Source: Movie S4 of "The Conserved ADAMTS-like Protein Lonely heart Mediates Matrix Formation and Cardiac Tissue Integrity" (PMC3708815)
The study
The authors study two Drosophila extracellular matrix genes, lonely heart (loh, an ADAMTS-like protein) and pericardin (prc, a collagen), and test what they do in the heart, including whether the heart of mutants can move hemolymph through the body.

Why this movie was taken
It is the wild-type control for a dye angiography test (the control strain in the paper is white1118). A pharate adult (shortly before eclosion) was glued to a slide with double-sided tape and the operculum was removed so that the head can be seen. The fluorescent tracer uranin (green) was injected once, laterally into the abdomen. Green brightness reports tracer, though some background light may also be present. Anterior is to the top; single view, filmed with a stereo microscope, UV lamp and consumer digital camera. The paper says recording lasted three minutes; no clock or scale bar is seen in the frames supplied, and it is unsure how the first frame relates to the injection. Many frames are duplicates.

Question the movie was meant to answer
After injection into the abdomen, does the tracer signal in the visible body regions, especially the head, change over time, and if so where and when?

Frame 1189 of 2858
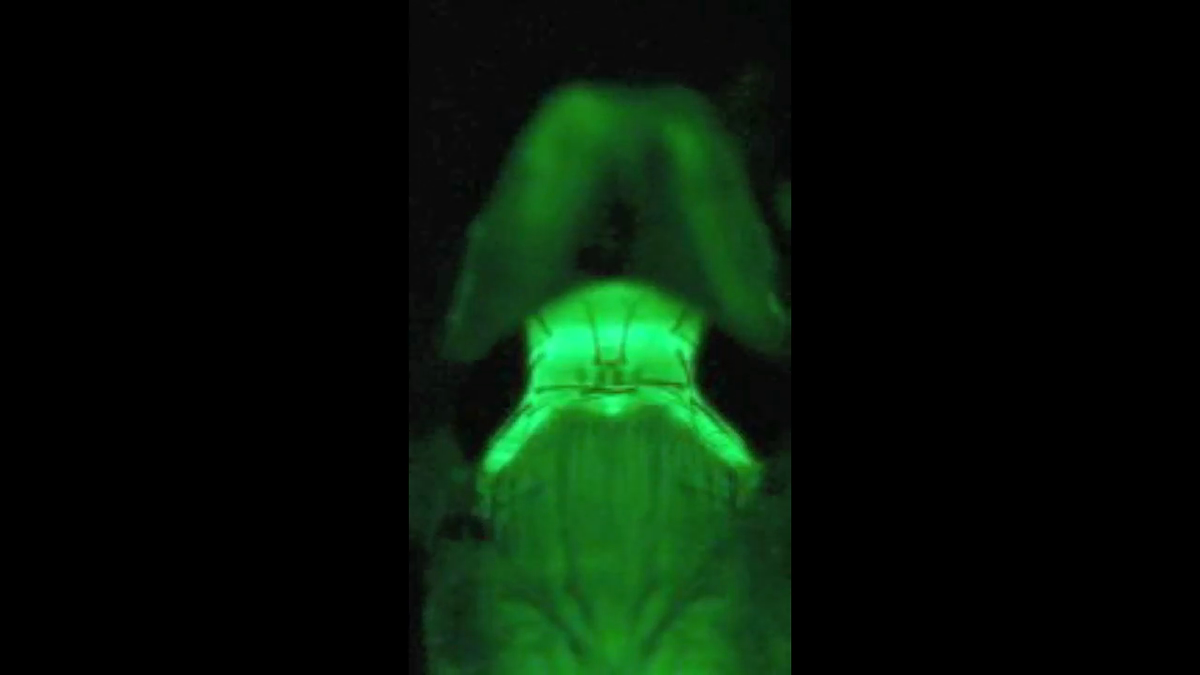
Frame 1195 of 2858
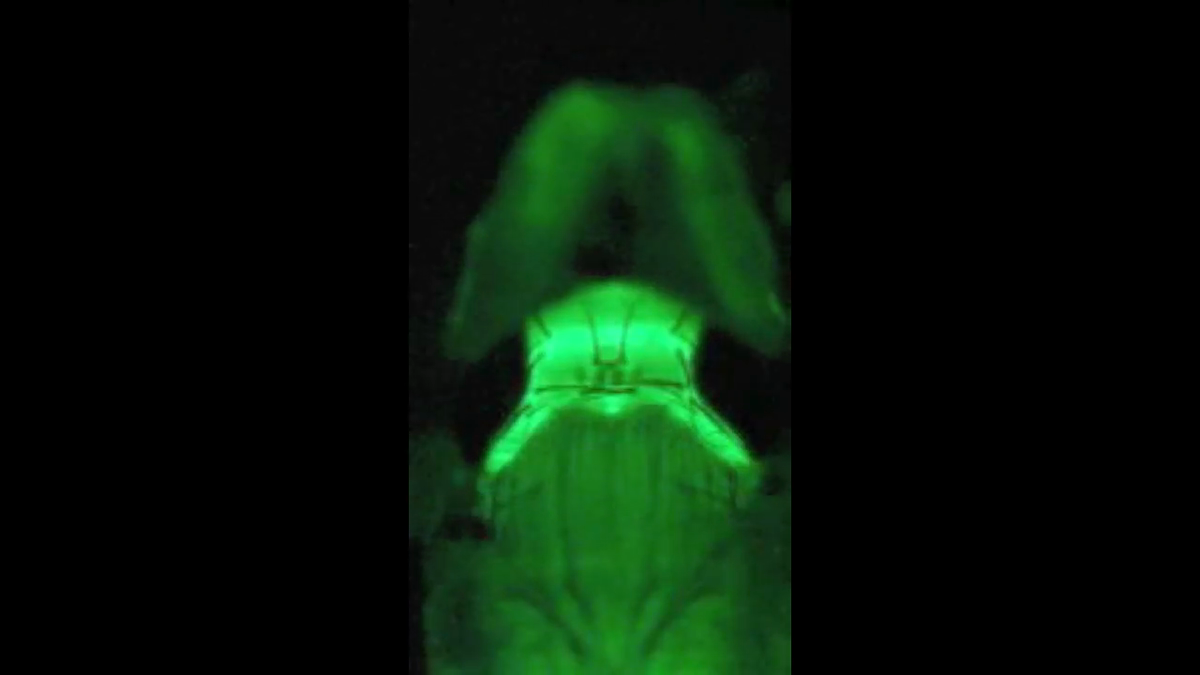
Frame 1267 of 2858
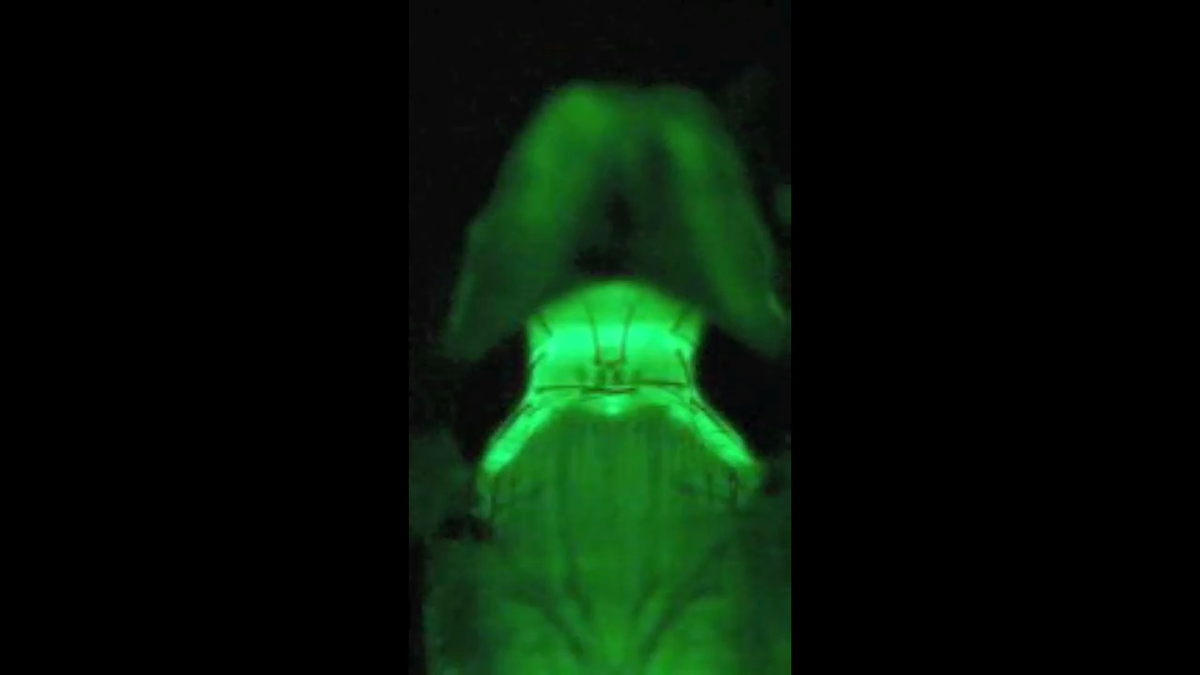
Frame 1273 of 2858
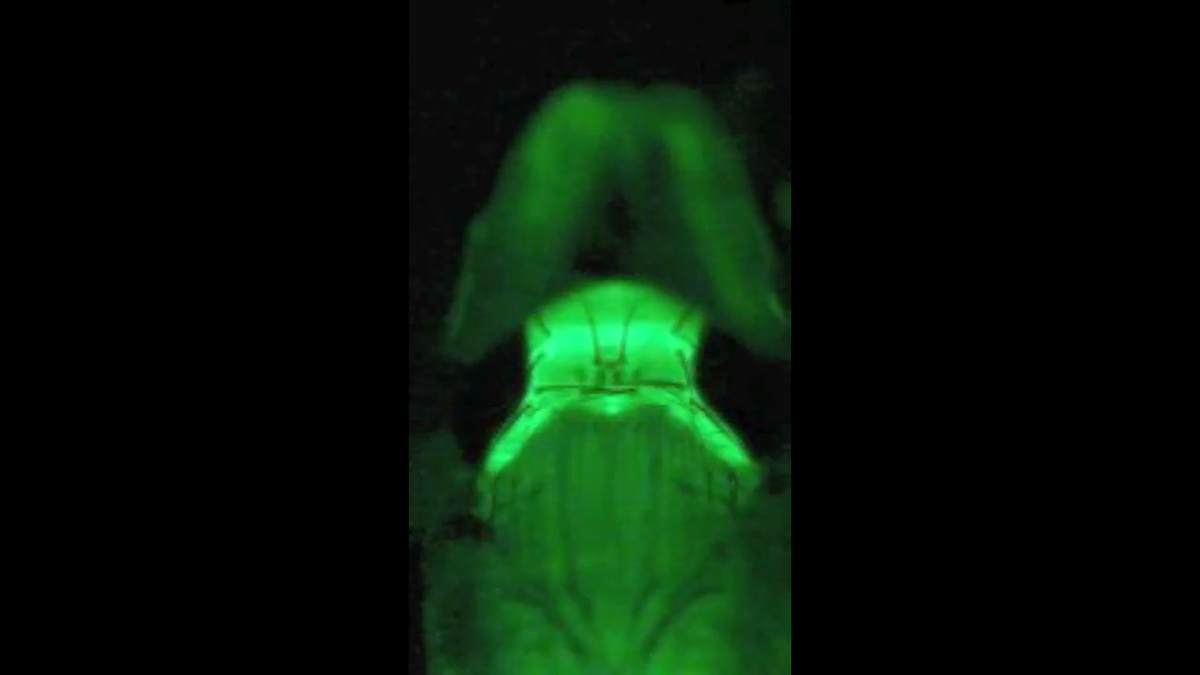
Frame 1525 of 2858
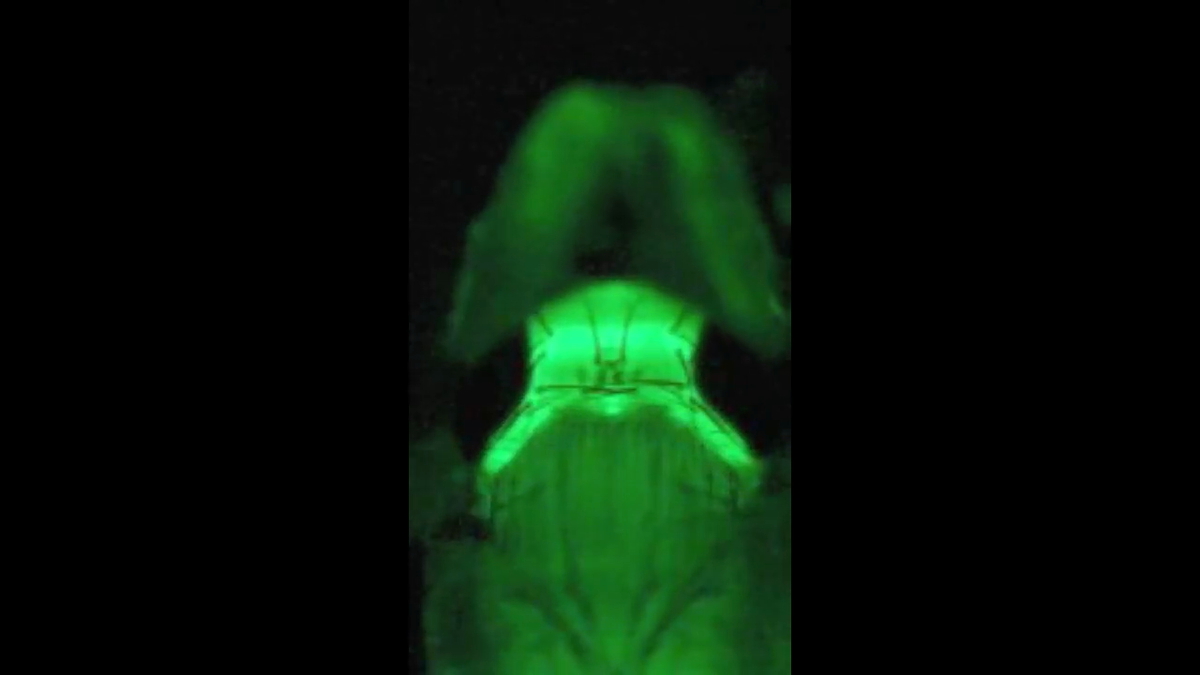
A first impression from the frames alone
Fluid jumps inside the head, from the rims to the front, without a thoracic pulse. Seen: the rims suddenly lose a few percent, most clearly near frame 1273, while the front gains about 3% and no thoracic glow appears; they recover over about 4 s. A similar rim loss occurs about 5 s earlier, near frame 1195, without a clear frontal gain, so the rapid dimming of the rims repeats. Inference: a structure inside the head displaces hemolymph between compartments, for example feeding-pump muscles, ptilinal muscles preparing for eclosion, an accessory pulsatile organ or air sacs. This would be a second source of movement in the head, independent of the heart, that could mix fluid during cardiac pauses.

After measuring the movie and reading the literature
Fly's head shifts in jerks before it hatches
In one dye-filled fly about to leave its pupal case, the glowing bands behind the eyes suddenly became narrower several times because the dark eye edge moved by one or two pixels and slid back, while nearby head surface also moved; whether fluid was pushed forward each time is not settled.

What could not be tested comes first: no muscle is visible, only one animal exists, and the middle of the head is saturated, so neither the actuator nor a fluid balance can be established.

The fly is still in its pupal case. Green dye lights its head between two dark eyes, and a bright rim lies between each eye and the thorax. The first reader saw both rims dim near frames 1195 and 1273 and proposed fluid jumping forward.

The dimming is real. At 1271 the rims lose 4-5% in one sample and the front gains 3.7%, while arches and background stay flat. At 1196 the rims fall and the front falls too. A scan finds nine sudden inward steps of the eye-side rim edge, seven on both sides, one left and one right. A clear front gain accompanies four of six rim-brightness drops.

In profile, the rim mainly narrows. Loss is 20-30 levels at its eye side, 1-4 in the core and almost none beside the thorax. The edge moves about 1.8 px at 1271, against control noise near 0.1 px. A fit assigns 63-107% of the loss at 806, 1156, 1196 and 1271 to edge shift, with residual dimming up to 1.7%; injected dimming returns no shift.

The surface moves too. At 1271 the left and right orbital bristles move apart by 1.0 and 0.75 px while mid-head bristles stay within 0.25 px; at 1951 only the right moves. A rigid nod cannot do this, although a rigid part of 0.5-0.7 px exists at 806, 1156 and 1196. The best account is a brief non-rigid movement of eye border and soft cuticle. Head-capsule or ptilinal muscles are my leading inferred cause. Retinal muscles, known to act spontaneously in adults (PMC10103069), are less likely alone because the medial eye edge travels about as far as the cuticle.

Several results go against a purely geometric reading. The dome brightens more than its advance explains. Heart pulses move the rim edge outward, so filling can shift it. The occiput stays dim after 1196 until thoracic pulses resume. Fluid displacement is therefore possible as a consequence. Independence from the heart is not shown: the events' fit to cardiac gaps has p = 0.17.

The paper shows only head accumulation at four times. I found no report of these movements in pharate flies in a limited search.

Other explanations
1) Fluid displaced between compartments (the reader's idea). As a consequence of the movement, about 45%; as the sole cause, about 10%. For: dome +3.7% at 1271, fitted as 2.4% gain plus 0.43 px advance; a narrower rim may hold less fluid; heart pulses at 601, 861 and 1341 push the edge the other way (0.16-1.05 px outward) with +0.8-2.6% gain, so filling can itself move this edge (861 and 1341 also overlap recovery; 601 does not). Occiput stays dim after 1196 until thoracic pulses resume near 1336. Against: no front gain at 1196 and none above noise at 1951; core rim loss only 1-2%.
2) Rigid head movement alone, about 10%. For: mid-head bristles shift back about 0.5 px at 806 and 1156, and left about 0.7 at 1196, so a rigid part exists in 3 of 5. Against: opposite bristle movement at 1271, one-sided 1951.
3) Feeding pump, frontal pulsatile organ or air sacs: about 7%; nothing specific seen, not excluded.
4) Codec, focus, exposure or camera shift: about 3%. Arches and thorax do not step; keyframe positions were not available, so that test is indirect.

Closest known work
Nearest: PMC10103069 (opened, checks, passages): two retinal muscles in adult Drosophila, spontaneous movements, eyes able to move separately. Same: sudden, sometimes one-sided eye movement. Different: adults, pseudopupil tracking, much faster, no dye, no cuticle movement in passages read. PMC4126468 (opened): review of fly retinal micro-movements. PMC11925464 (opened): dye angiography in prepupae, head accumulation. PMC10671814 (opened): thorax through eclosion; no ptilinum passage on head movement found. Left as new: repeated non-rigid jerks of the eye border and orbital cuticle in a pharate adult, seen by dye. PMC5584993, PMC7225733, PMC2942807 only in search lists; source reference 31 not opened.

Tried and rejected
Retina-only reading, my first favourite: weakened by bilateral cuticle movement. Heart-pause link: p = 0.17. Pure uniform dimming: edge-shift fit and injected dimming reject it, though a threshold edge alone moves 0.66 px if only bright pixels are dimmed 6%. Camera drift: injected 0.5/-0.4 px shift recovered, thorax and arch shifts like controls. Air, pump and pulsatile-organ causes could not be tested. Minimum tracking failed for right-hand bristles, replaced by block matching on a 0.25 px grid; left orbital vertical movement is inconsistent (-0.5 at 806, +0.5 to +1.25 elsewhere). Recovery-time fits disagreed. Scripts in checks crashed; 35 finished only the event fits, controls were rerun in 37.

